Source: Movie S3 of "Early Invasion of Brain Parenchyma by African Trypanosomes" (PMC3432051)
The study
The authors infect C57Bl/6 mice with fluorescent bloodstream-form African trypanosomes and film the blood vessels of the cerebral cortex in living, anaesthetised animals by confocal microscopy through a cranial window, following parasites, blood cells and vessels at different times after infection.

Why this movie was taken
It looks at a parasite within a cortical capillary, two days after infection with 10^6 Trypanosoma brucei brucei 90-13 expressing mOrange (Tbb-O; shown red to orange). The vessel lumen is filled with injected Alexa 647-labelled albumin (shown green). Blood cells exclude this marker and appear dark; fast-moving cells are distorted into streaks by the scanning. Nuclei are stained with Hoechst (blue in the paper; the faint purple spots outside the vessel are not identified). Single panel; the printed clock runs from 0.00 to 81.50 s, about 1.6 s per frame. Scale bar 20 µm.

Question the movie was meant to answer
How does the trypanosome move inside the capillary, how is its body oriented as it moves, and how does this relate to the state of the blood flow?

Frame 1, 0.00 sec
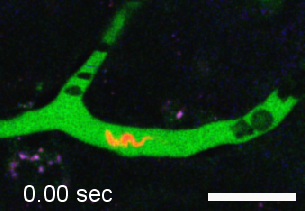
A cortical capillary meets a side branch here, and its endothelium holds the labelled albumin sharply within the lumen, so the vessel wall shows no obvious leak. Blood cells exclude the albumin and serve as flow markers. In awake mice, red cells in cortical capillaries average about 0.7 mm/s (PMC6636997), far faster than a trypanosome swims, so a parasite in normally flowing blood should be swept along. *T. brucei* swims by beating a flagellum attached along its body, with waves usually starting at the free anterior tip and pulling the cell tip-first. The experiment asks whether this motor can move the parasite when flow weakens, and which end leads.

At this moment flow looks slow or stalled in the parasite's limb: two blood cells at its far end keep rounded outlines, and the parasite itself is resolved rather than smeared. Just beyond those cells the albumin ends abruptly at concave edges. Tightly packed cells may plug the lumen there, though the vessel could also leave the optical section. The side branch is less clear, as its cells look flattened and one thin streak suggests some movement. The mOrange parasite lies lengthwise near the junction, its body thrown into several bends within a lumen about 6 µm wide. Its tapered end, probably the flagellar anterior, points away from the junction. One frame cannot show whether it is advancing, and at 1.6 s per frame individual flagellar beats will be missed.

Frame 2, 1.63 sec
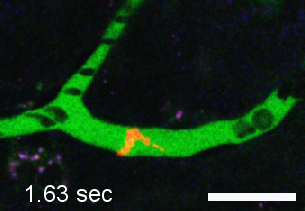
The trypanosome is probably swimming under its own power, thin tip first, away from the junction. Its blunt rear has shifted about 2.7 µm that way and the middle of its body about 2.3 µm, roughly 1.4 µm/s net, while the two blood cells further along the same limb have moved well under 1 µm. The thin front is only faintly in focus at 0.00 s and already reached about as far as it does now, so its own gain cannot be judged. Plasma drift explains little of the body's advance, though a single interval cannot exclude shortening or back-and-forth motion.

The parasite has also reshaped from several shallow bends into one sharp fold spanning the lumen, its blunt end at one wall and the fold at the opposite one. Flagellar bending probably drives this, and wall contact might help it push, but adhesion cannot be judged yet.

Flow in the side branch is now clearer: its cells have been replaced or rearranged, and two distorted cells now occupy the junction and the neighbouring limb. Blood probably passes between those two vessels, bypassing the parasite's near-stalled limb; its direction is unresolved.

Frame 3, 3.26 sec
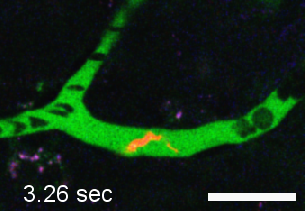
The trypanosome keeps swimming tip-first away from the junction, so the first advance was not simply the outward half of a back-and-forth wriggle. Its thin tip has gained about 3 µm, its blunt rear roughly 1.5–2 µm and the middle of its body about 2.5 µm, a net 1.5 µm/s, while the two blood cells ahead have stayed essentially in place. Near-still plasma cannot explain this, which strengthens the case for flagellar propulsion with the thin end leading.

The parasite has opened its sharp fold into a longer, shallower bend, probably as waves pass along the body between samples. Its thin front looks interrupted, most likely where it leaves the optical section. The rear has slipped forward from its earlier wall contact, which argues against firm attachment there.

Different cell arrangements in the side branch and more blood cells in the adjoining limb support continued flow past the junction. Their flattened outlines suggest movement too fast to match individual cells between frames, so direction remains uncertain.

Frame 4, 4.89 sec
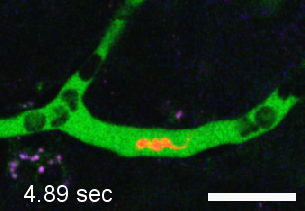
The trypanosome keeps advancing tip-first, and its pace barely changes while blood flow next door appears to slow, as expected if its own flagellum drives it. Its rear and thin front have each gained about 2.5 µm, while the rounder blood cell ahead has shifted only about half a micrometre. The body has gone from one long bend to several tight undulations, with a fine hooked front that fits the free flagellar tip. It now lies near the lumen's midline, clear of both side walls in this optical section, so steady contact with those walls seems unnecessary for progress; contact above or below cannot be seen.

Blood cells at the junction and in the adjoining limb now have fuller, rounder outlines instead of flattened ones, suggesting flow there has slowed, at least briefly. One cell nearly fills the narrow side branch, leaving only a thin rim of albumin-labelled plasma. Such a tight fit could raise resistance, but whether it caused the slowing is a guess.

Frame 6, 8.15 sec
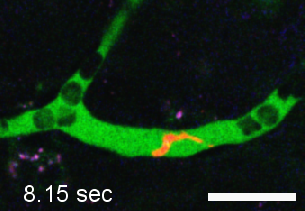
The trypanosome keeps swimming thin end first through almost still plasma, though its rear is now advancing more slowly. Over 3.3 s the rear gains about 3.5 µm and the visible tip about 5.5 µm, most of that tip gain in the first half as the compact undulations open into a longer body. Tip gain therefore partly reflects straightening, and the rear's roughly 1 µm/s is the safer measure of progress. The rear swings from midline to one wall and then the opposite one, while the mid-body now reaches the other wall. Such brief contacts fit bending waves confined by a narrow lumen and argue against lasting adhesion, though they could give the cell something to push on.

Flow past the junction has nearly stopped, so individual blood cells can now be followed: they creep 1–2 µm from the adjoining limb toward the side branch, and another enters behind them. The cell filling that branch barely moves, so it may be holding up those behind. The two cells ahead of the parasite shift only about half a micrometre.

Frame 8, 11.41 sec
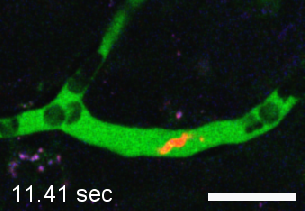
The trypanosome has stopped making steady headway, although its flagellum probably keeps beating. Its rear gains only about 1.5 µm in 3.3 s, and the two blood cells ahead drift roughly 0.5–1 µm the same way, so little of that gain need be swimming. The thin front first curls back toward one wall, shortening the parasite by about half, then partly reaches forward again, now as an isolated spot that is probably flagellum crossing the optical section. Bending without advance fits a pause or a tumble-like episode; in other work, *T. brucei* alternates such episodes with runs. The front still points away from the junction, so the parasite has not reversed.

At the junction, blood cells creep another 2–2.5 µm toward the side branch, confirming the direction. The foremost now closes up behind the cell filling that branch, whose far edge hardly moves, supporting a slow queue there. Whether it is the obstruction or is itself held up further along is unknown.

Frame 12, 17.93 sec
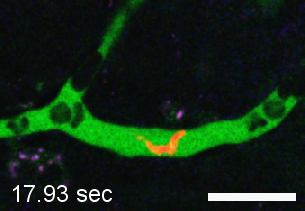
The trypanosome briefly resumes its outward run, then turns around inside the capillary and now probably swims back toward the junction, again thin end first. Until 14.67 s its thin front stretches further away from the junction and its rear follows by about 3 µm, so the loss of headway at 11.41 s was only a pause. The front then hooks against one wall as the body bunches up. By 16.30 s the thin end faces the junction and the thicker end points away. The turn itself falls between samples, but a flexible body folding back on itself would explain a reversal of orientation in a lumen only about 6 µm wide. In zebrafish, the related *T. carassii* inverts direction by a whip-like swing of flagellum and body in capillaries without flow (PMC6759355). In the last 1.6 s the thin tip gains about 2 µm toward the junction while the thick end follows, partly by bending.

The two blood cells beyond the parasite drift about 1–1.5 µm away from the junction over the interval, so plasma is not carrying it back. Cells still creep from the adjoining limb, and the foremost packs further into the side branch, whose column of cells barely advances at its far edge.

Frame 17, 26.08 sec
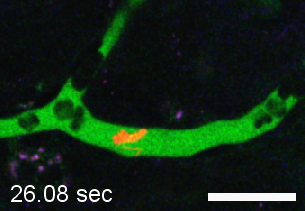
The trypanosome completes a sustained tip-first run back toward the junction, then folds its front over and stops. From 17.93 to 24.45 s its thin tip and thick rear both gain about 10 µm, averaging 1.5 µm/s, so this is travel and not merely straightening. The blood cells behind it drift at most about 1 µm the opposite way. The same thin end has now led runs in both directions along near-still plasma, which strongly supports flagellar propulsion with the anterior leading.

The body swings between the walls during the run, so contact remains brief. The tip comes within roughly 3–4 µm of the cells clustered at the junction. By 26.08 s the thin part lies doubled back along one wall, pointing away from the junction, while the thick body bunches near the opposite wall. This is probably the start of another reorientation; no contact with a blood cell is seen to trigger it.

The incoming blood cell creeps only about 2 µm in 8 s, and the packed side branch hardly advances.

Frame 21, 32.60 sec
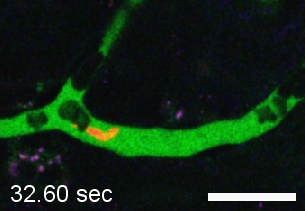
The trypanosome resumes its tip-first run and threads its thin front past the blood cells at the junction. The fold seen at 26.08 s was only a brief interruption, not the reorientation I suggested: by 27.71 s the front has swung back toward the junction, while the rear slips back about 1 µm. Tip and rear then each gain about 7–8 µm in 4.9 s, roughly 1.5 µm/s as in the previous run. The blood cells at the far end drift about 1 µm the opposite way, so this is again swimming.

By 30.97 s the thin front reaches the smaller junction cell, and at 32.60 s a spot of mOrange lies on that cell's far side. The spot is probably the anterior, with the flagellum passing above or below the cell out of section. The small cell changes outline and shifts about 1 µm over the interval. The parasite may nudge or deform it, but its larger neighbour and the incoming cell creep forward similarly, so crowding or slow flow could explain this. The side branch remains packed.

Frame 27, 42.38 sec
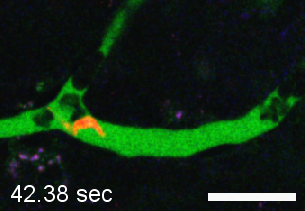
The trypanosome's run gives way to repeated probing at the junction: it keeps bending, but the thick body barely gets past the crowded blood cells. Its rear moves forward and slips back, netting only about 3 µm in 9.8 s (0.3 µm/s, against 1.5 in the runs), while the thin front reaches out, withdraws by 35.86 s and reaches out again. By 42.38 s the front has swept from the wall opposite the side branch to beside the incoming cell. Orientation is unchanged, so this is not a reversal.

At 34.23 s a continuous thin front slips between the small junction cell and the wall, confirming the isolated spot as the anterior.

The junction cells change outline between samples as the body bends against them, whereas the incoming cell stays round and creeps about 1.5 µm. This strengthens the case that the parasite jostles them, though rotation or focus could contribute. The larger one moves about 2 µm toward the side branch, whose packed column does not visibly advance. Crowding probably slows the parasite, but a spontaneous pause is possible.

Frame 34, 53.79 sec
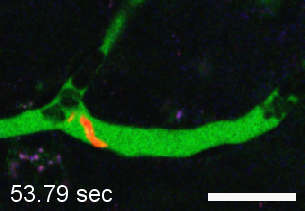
The trypanosome stays stalled at the junction, its motor active but producing no net travel. Its rear slides back and forth by up to about 4 µm and ends within about 0.5 µm of its starting position along the vessel, though pressed toward the wall opposite the side branch. The thin front still leads: it withdraws by 45.64 s, reaches up between the blood cells at 48.90 s, then by 52.16 s lies across the incoming cell before retracting again. It probably passes over or under that cell rather than entering it, since the cell keeps its dark interior afterwards.

The incoming cell creeps about 2 µm into the junction and closes up against the larger cell there. The smaller junction cell is no longer separately visible from 48.90 s; it may have rolled out of section or packed behind its neighbour. Its loss from view brings no breakthrough, so that cell alone was probably not the obstacle. The packed side branch does not advance, keeping the queue in place, but spontaneous tumbling remains an alternative explanation for the stall.

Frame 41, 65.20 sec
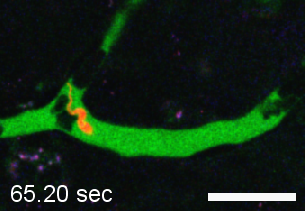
The trypanosome works its thin front past the crowded blood cells to the mouth of the side branch, but its body does not get through. Until 58.68 s the rear shuffles without gain while the front sweeps across the incoming cell and withdraws. The front then reaches along the larger junction cell, folds into what looks like a hairpin by 63.57 s, and straightens by 65.20 s into a continuous thin process ending at the branch mouth. The rear lies 3–4 µm forward of its place at 53.79 s, but no further than it swung at 57 s, so this is a longer reach and not yet a lasting advance.

As the front occupies this space, the larger blood cell looks narrower and shifts about 2 µm back from the branch, against its earlier creep. The incoming cell is displaced about 3 µm across the junction. Backward movement is hard to explain by the slow inflow, so pushing by the flagellated front is now the better reading. In vitro, trypanosomes readily displace red cells but were not seen to deform them (PMC3499580), so the narrowing may be the cell turning edge-on or leaving focus. The branch column has not advanced, so the route ahead remains blocked, while another blood cell arrives in the adjoining limb.

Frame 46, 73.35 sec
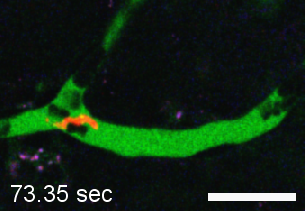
The trypanosome still makes no lasting headway at the junction, rocking back and forth with its thin front leading. By 68.46 s its rear has slipped about 5 µm back from the junction. It then surges forward by about 7 µm, so that at 71.72 s its body lies roughly 2 µm further in than before the slip, but it falls back and ends slightly behind its starting point. The front sweeps between the side-branch mouth and the adjoining limb, where it lies at 73.35 s.

The blood cells respond to this motion, strengthening the case for pushing. As the front withdraws, the larger cell regains a rounder outline, which fits a disc-shaped red cell turning back face-on or recovering its shape. The incoming cell is then displaced about 3–4 µm into the parasite's own limb and lies beside its body, while distant cells barely drift. Parasite and blood cell thus seem to be squeezing past each other. A third cell is now distinct at the junction, perhaps the smaller one lost earlier. The branch column remains packed, leaving the adjoining limb probably the easier exit.

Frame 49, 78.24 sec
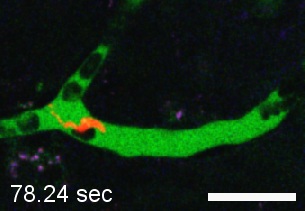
The trypanosome at last squeezes past the blood cell into the junction, then falls back just as the side-branch queue lurches forward. From 73.35 to 76.61 s its rear gains about 5 µm (1.6 µm/s, as in its runs) while its front extends into the adjoining limb. Its whole body then lies bunched at the junction, with the displaced blood cell now behind it in the limb. By 78.24 s its rear is about 7 µm back in the limb, the body re-extended, and the thin front still leads across the junction to the opposite wall. Whether the parasite recoiled by its own bending or was pushed by inflowing plasma is unresolved.

Through 76.61 s the queue barely advances. In the next interval its trailing edge moves about 10 µm deeper into the branch, and albumin-rich plasma and two blood cells fill the space behind it. The next cell in the adjoining limb moves in by about 5–6 µm. This is at least 3–6 µm/s, far above the earlier creep. The albumin beyond the queue disappears as the dark column moves into its place, so the column has shifted rather than dispersed. Release downstream or a change in driving pressure is likely; a contribution from the parasite's jostling is a guess.

The blood cell beside the parasite moves about 1 µm during the surge and the far end of the limb is unchanged, confirming that the flow bypasses this limb.

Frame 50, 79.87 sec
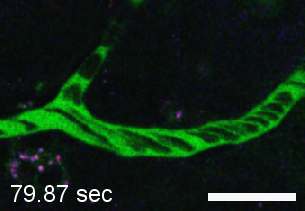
Blood flow suddenly resumes through the capillary that had been near-stagnant, and the trypanosome is gone, almost certainly swept off because its swimming cannot compete with perfusion. The dark stretch that had ended the albumin column at the limb's far end throughout is now open. The two distant blood cells, long packed against it, are replaced by a train of scan-distorted cells running through it and filling the limb. The stagnation was therefore probably due to a plug of packed cells there, and its release let blood through. What freed it is not visible.

The slant of the cells in the limb and the flattening of those climbing toward the far end both suggest flow away from the junction if the scan ran from top to bottom. The side branch supports that scan direction: its cells were also flattened early on, when blood was probably moving up into it. No mOrange remains in view. To leave by the far end within 1.6 s, the parasite had to travel at least 50 µm, about 30 µm/s or some twenty times its run speed; even the shortest exit needs about 15 µm/s. Its complete disappearance also argues against firm adhesion to endothelium or blood cells, although its exit was not captured.

The side-branch cells have hardly moved since their brief advance, so flow now bypasses that branch instead.

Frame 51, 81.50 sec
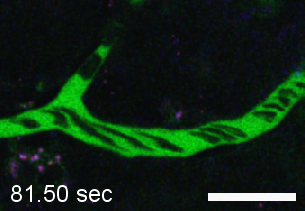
Perfusion persists through the capillary, and the trypanosome has not returned, so its removal fits sustained flow rather than a momentary pulse. A new arrangement of slanted blood cells fills its former limb, with no mOrange among them. If each scan takes most of the 1.6 s interval, this slant implies speeds of some tens of µm/s, well above the parasite's 1.5 µm/s runs. The less sheared cell in the adjoining limb may mean slower flow there, or partly reflect the vessel's angle to the scan.

The blood cell nearest the side-branch mouth has vanished, leaving albumin-labelled plasma, while the cell deeper inside has not moved. The missing cell was therefore probably drawn back into the passing stream, though it may have rolled out of focus. The branch remains bypassed.

Together, the movie supports flagellar propulsion, thin end first in both directions, when blood is nearly still; once flow resumes, blood transport probably overrides swimming. The parasite's exit itself was not captured.

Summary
A trypanosome pulls itself by a flagellum attached along its body, but a capillary lets that motor matter only when blood nearly stops. From 0 to about 8 s the mOrange parasite swims thin end first away from the junction at about 1.4 µm/s, while blood cells ahead barely drift. It pauses around 10–11 s, advances again until about 14.7 s, reverses by 16.3 s, then swims back at about 1.5 µm/s, with one interruption near 26 s. From about 33 to 73 s it probes among blood cells crowded at the junction, bending vigorously with little net gain. By 76.61 s it squeezes past one into the junction, then slips back. Its limb stays near-stagnant because the far end appears plugged: the albumin stops at a dark stretch, and two cells drift about 7 µm to pack against it by about 50 s. The side branch flows at first but is blocked by a dark column from 4.89 s; this lurches about 10 µm forward at 78.24 s. By 79.87 s the far-end stretch has opened, scan-sheared blood cells fill the limb and the parasite is gone, probably swept away. Its exit falls between frames. The albumin stays within the lumen throughout, so the vessel shows no obvious leak, and the parasite is never seen crossing the wall.

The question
The movie answers partly: clearly for orientation and slow-flow swimming, indirectly for the effect of flow. The parasite advances by undulating, thin end leading, in both directions along the same limb (0.00–8.15 s outward; 17.93–24.45 and 27.71–32.60 s back). The return runs go against the slight drift of the distant blood cells, so plasma did not carry it. The thin end is probably the flagellar anterior, but no flagellar marker confirms this, and 1.6 s sampling misses individual beats. Between 78.24 and 79.87 s renewed flow coincides with its disappearance, so transport by blood is inferred rather than seen. In zebrafish, *T. carassii* behaves similarly: flowing blood drags it along, but it swims and inverts direction where flow is interrupted (PMC6759355).

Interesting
1. The parasite reverses inside a lumen about 6 µm wide (14.7–16.3 s), probably by folding. This could let it search stalled capillaries in both directions. A whip-like turn of flagellum and flexible body is known for *T. carassii* in capillaries without flow (PMC6759355). I am confident of the reversal, less of its mechanism. Imaging at over 100 frames per second, with a flagellar label, would test whether this is the same turn. It would also show why net progress is slow here, when *T. brucei* can exceed 20 µm/s in culture medium or blood (PMC3499580).

2. Blood cells change outline and shift against the earlier creep as the parasite bends among them (58–73 s). It may push on them, perhaps gaining traction or loosening a queue. In vitro, trypanosomes displace red cells but were not seen to deform them (PMC3499580), so the outline changes may be cells turning. I am moderately confident of the pushing; any effect on the queue is a guess. Volumetric imaging beside motility-deficient parasites would help.

3. Flow switches between branches: both outlets are blocked by dark columns for most of the movie, then the branch column shifts and, within about 3 s, the limb's far end opens and takes the flow. The switch is clear; what forms or frees the plugs is not. Neither shows a Hoechst-bright nucleus, unlike the arrested leukocyte in another movie of this study, which leans toward packed red cells, but staining is weak here and a nucleus could lie out of plane. Brief capillary stalls also occur in mouse cortex without this infection (PMC10495839). Comparing stalls in uninfected and awake mice, with leukocytes and platelets labelled and neighbouring vessels imaged, would separate infection, anaesthesia and pressure.

